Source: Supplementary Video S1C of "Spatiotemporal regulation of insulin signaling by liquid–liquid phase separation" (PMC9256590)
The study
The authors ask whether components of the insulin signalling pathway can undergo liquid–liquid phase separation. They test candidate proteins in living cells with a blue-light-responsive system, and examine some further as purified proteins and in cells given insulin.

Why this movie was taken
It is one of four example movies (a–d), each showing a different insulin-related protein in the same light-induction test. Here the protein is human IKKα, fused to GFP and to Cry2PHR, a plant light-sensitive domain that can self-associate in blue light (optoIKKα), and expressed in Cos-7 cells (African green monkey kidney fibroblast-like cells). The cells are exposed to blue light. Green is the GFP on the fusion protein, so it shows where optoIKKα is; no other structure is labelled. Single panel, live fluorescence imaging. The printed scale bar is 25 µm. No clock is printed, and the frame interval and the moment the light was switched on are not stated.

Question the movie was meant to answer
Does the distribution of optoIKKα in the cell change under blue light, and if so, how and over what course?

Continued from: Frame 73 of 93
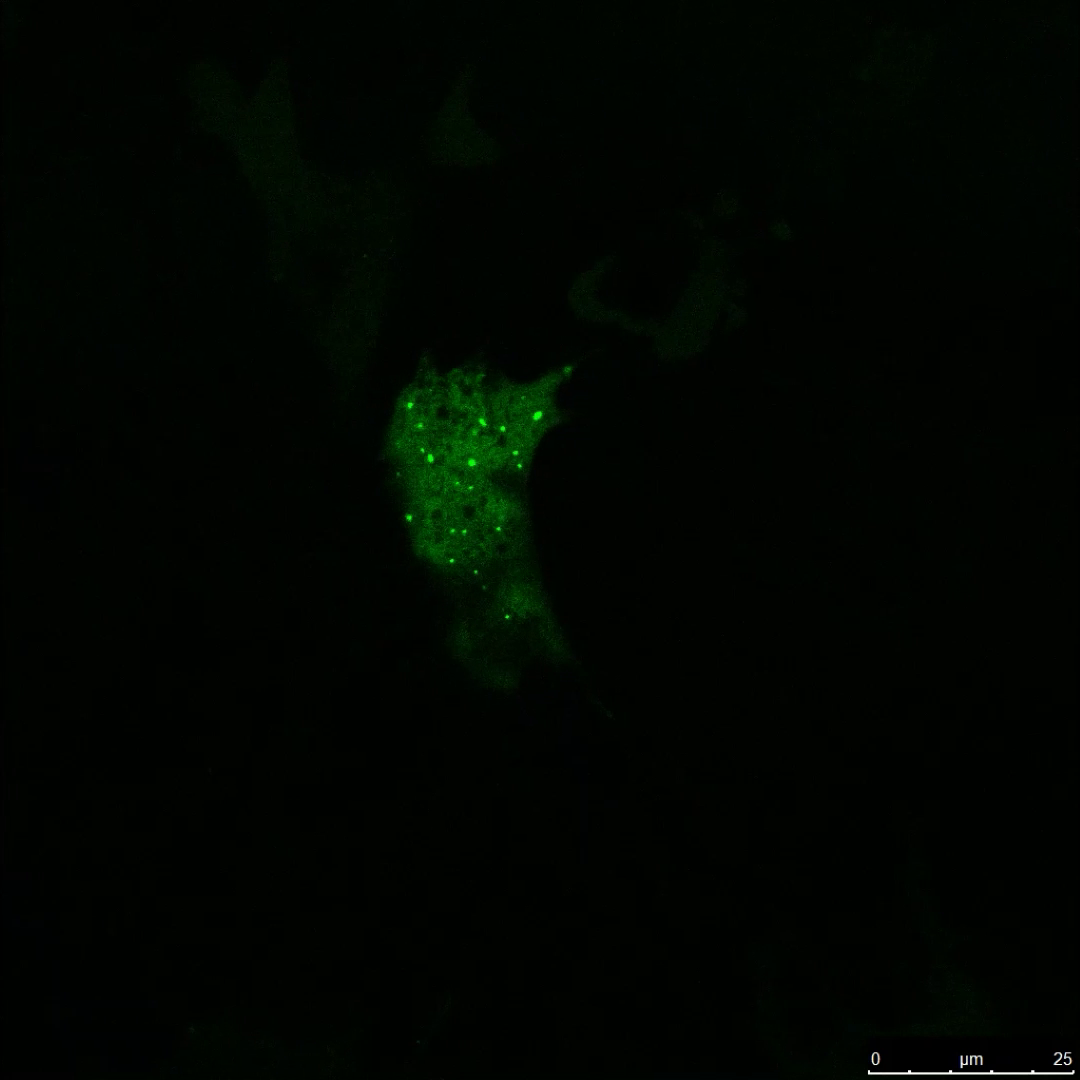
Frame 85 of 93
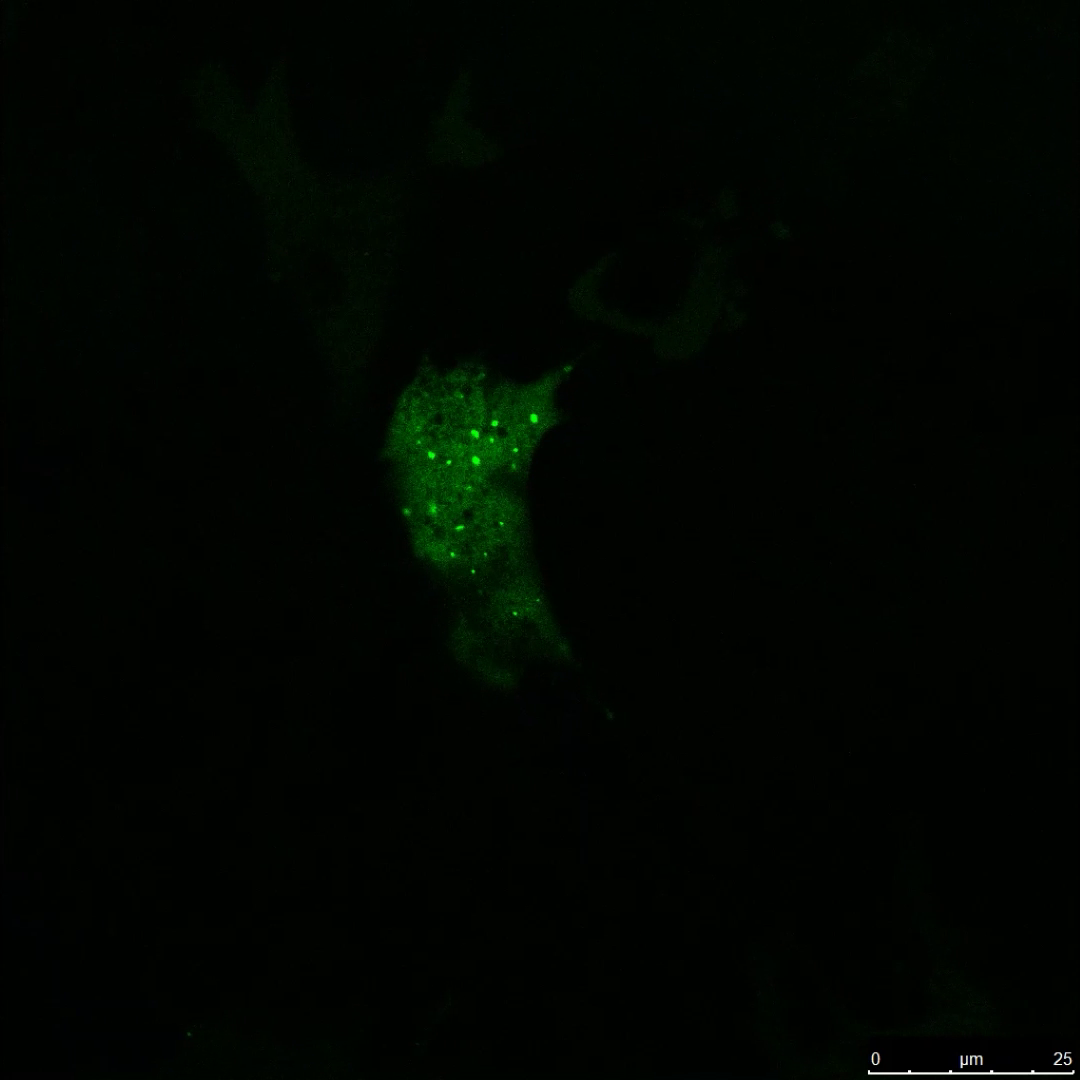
OptoIKKα is now redistributing among mobile assemblies rather than condensing further: the soluble pool shows no clear drop, and overall punctum number changes little. The best candidate for an encounter lies in the lower broad cytoplasm, where two small puncta about 1.5 µm apart give way to one elongated body that stays elongated to the end. They may have docked or begun to fuse. Without visible rounding, this could equally be slow, gel-like material, contact without mixing, or two spots too close to resolve.

The body at the base of the protrusion persists, looking elongated at first and more compact later, as relaxation or reorientation would produce. The central bodies dim and then brighten, while a spot near the upper margin fades, returns and is lost again. Such reversals suggest movement through the optical section and weaken the earlier hint of coarsening, which relied partly on losses near the margins. The neighbours remain essentially diffuse.

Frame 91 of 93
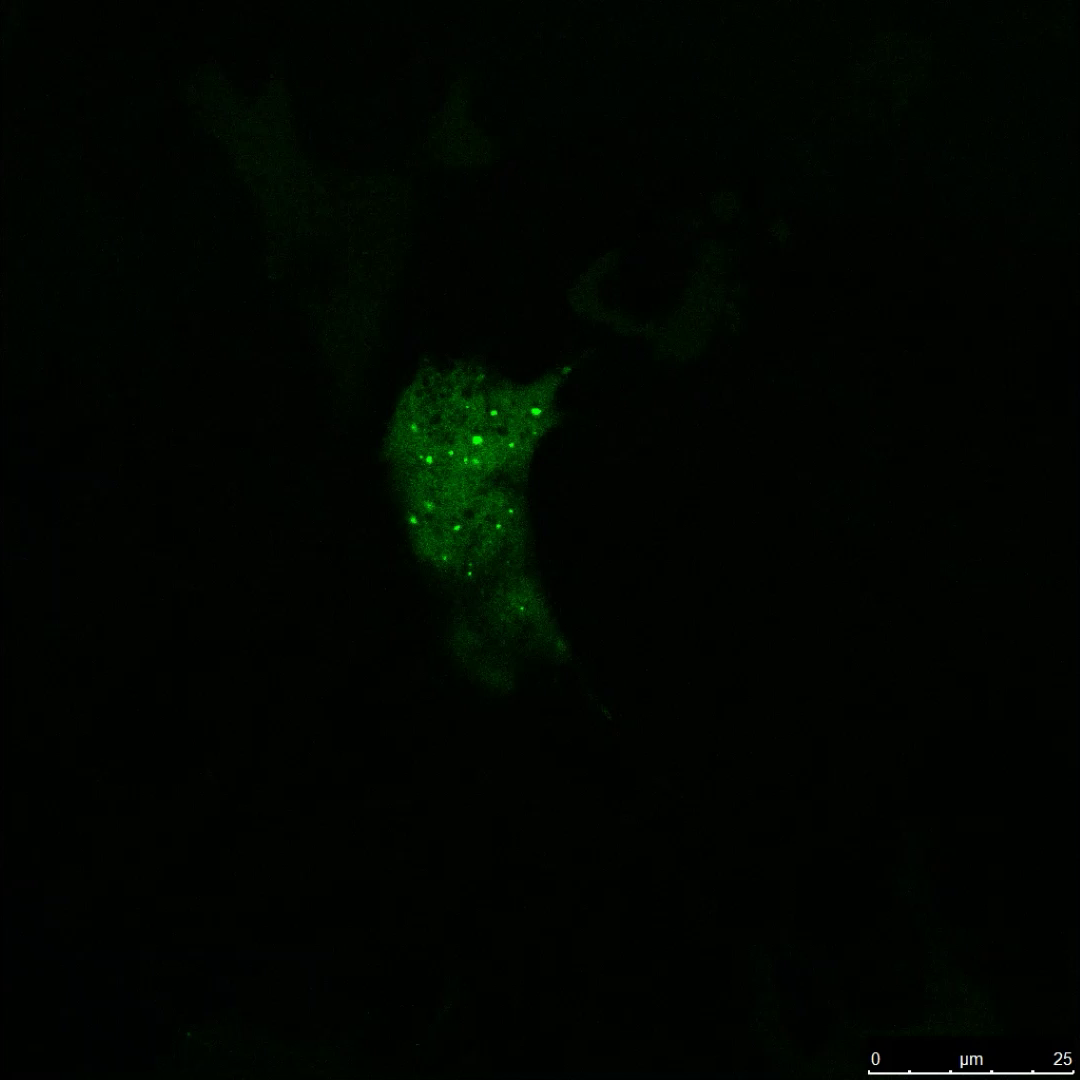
OptoIKKα gives a strong candidate for coalescence. In the central cytoplasm, two bright bodies lie a little over 3 µm apart; the upper one becomes elongated, with a small companion beside it, then gives way to a single larger, rounder body about 1.1 by 0.9 µm at half its height, the largest compact one in the cell. Meanwhile the lower body is replaced by dim spots, so either it or the companion may have been absorbed. Merging followed by rounding is what liquid-like material would do, but the contact itself was not followed, and movement in depth could mimic it.

The elongated body in the lower broad cytoplasm has shortened only partly, its length falling from nearly twice its width to about one and a half times. If it is a fused pair, it is relaxing slowly, as a viscous or gel-like material would, although reorientation would look the same. The body at the protrusion base changes its long axis instead, so not every assembly is a settled sphere.

The soluble pool remains large and the number of bright puncta is unchanged, consistent with redistribution among assemblies rather than new bulk condensation. The neighbours stay essentially diffuse.

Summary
OptoIKKα couples a kinase to Cry2PHR, whose blue-light-driven self-association raises the fusion's valency and tests whether IKKα will condense. In frame 1, one strongly expressing Cos-7 cell already held a few dozen small puncta in a large soluble cytoplasmic pool, with the nucleus largely excluded. Around frame 25 the puncta were brighter but no more numerous, and part of that gain lapsed before recovering. The bodies grew larger between about frames 49 and 61, when one appeared at the protrusion base and persisted, and became fewer from frame 61 onward; by frame 91 a central body measured about 1.1 by 0.9 µm. Puncta stayed mobile and some probably coalesced, but every image is held for three frames, leaving only 31 time points, and no complete fusion was followed. The share of signal in puncta rose from about 3% to 5–6%, so most optoIKKα remained soluble. Diffuse signal was flat until about frame 34 and fell mainly between frames 37 and 64. Over that stretch the narrow end and some neighbours lost signal and one neighbour's nuclear outline shrank, while part of that neighbour did not dim at all. A shift of the optical section therefore explains the loss better than photobleaching, and the gain in puncta covers only about a twentieth of it.

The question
Partly. optoIKKα's distribution did change under illumination: many small puncta (frame 1) became larger (frames 49–61), then fewer (frames 61–91), with the largest compact body in frame 91. The change was gradual and modest, more a coarsening of existing assemblies than a switch from diffuse to condensed; in the companion optoACLY movie, by contrast, puncta multiply under the same test. The optical section moved during the key interval, so part of the change may be a different slice of the cell. The movie does not show that blue light caused it, because puncta were present in the first frame, the light onset is unstated, and there is no dark period or Cry2-only control. Liquid behaviour is suggested by apparent merging and rounding (frames 49–55 and 85–91), but one elongated body relaxed only slowly and partly, so it is not demonstrated. Only one cell shows the change clearly.

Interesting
First, the faint neighbours stayed almost wholly diffuse under presumably the same light, apart from tiny spots. This could mean a threshold concentration for clustering; in other cells, Cry2 clustering efficiency and speed rise with its concentration (PMC5482817), so the threshold need not belong to IKKα. Confidence is moderate, since dim puncta could escape detection. Plotting punctum formation against expression across many cells, with Cry2-GFP alone as control, would test it.

Second, assemblies became fewer and larger while much protein stayed soluble. Coalescence or ripening could cause this, or loss of small puncta from focus. Confidence is low to moderate. In other work IKKα's partner NEMO forms liquid-like condensates that contain active IKK (PMC9402427), so staining for NEMO would show whether these bodies recruit the natural complex. Fast volumetric imaging with tracking would separate the causes, and FRAP plus a return to darkness would test exchange and reversibility.

Third, optoIKKα was largely kept out of the nucleus, at roughly a quarter to a third of the cytoplasmic signal in frame 1, with no clear nuclear condensates. In other cells IKKα shuttles through the nucleus and accumulates there when export is blocked (PMC3563485), so active export is one likely cause; the fusion's size or cytoplasmic partners are others. Confidence is moderate for the exclusion and low for its cause. A nuclear marker, an export inhibitor, and a fusion with an added nuclear localisation signal would test whether IKKα can cluster there.

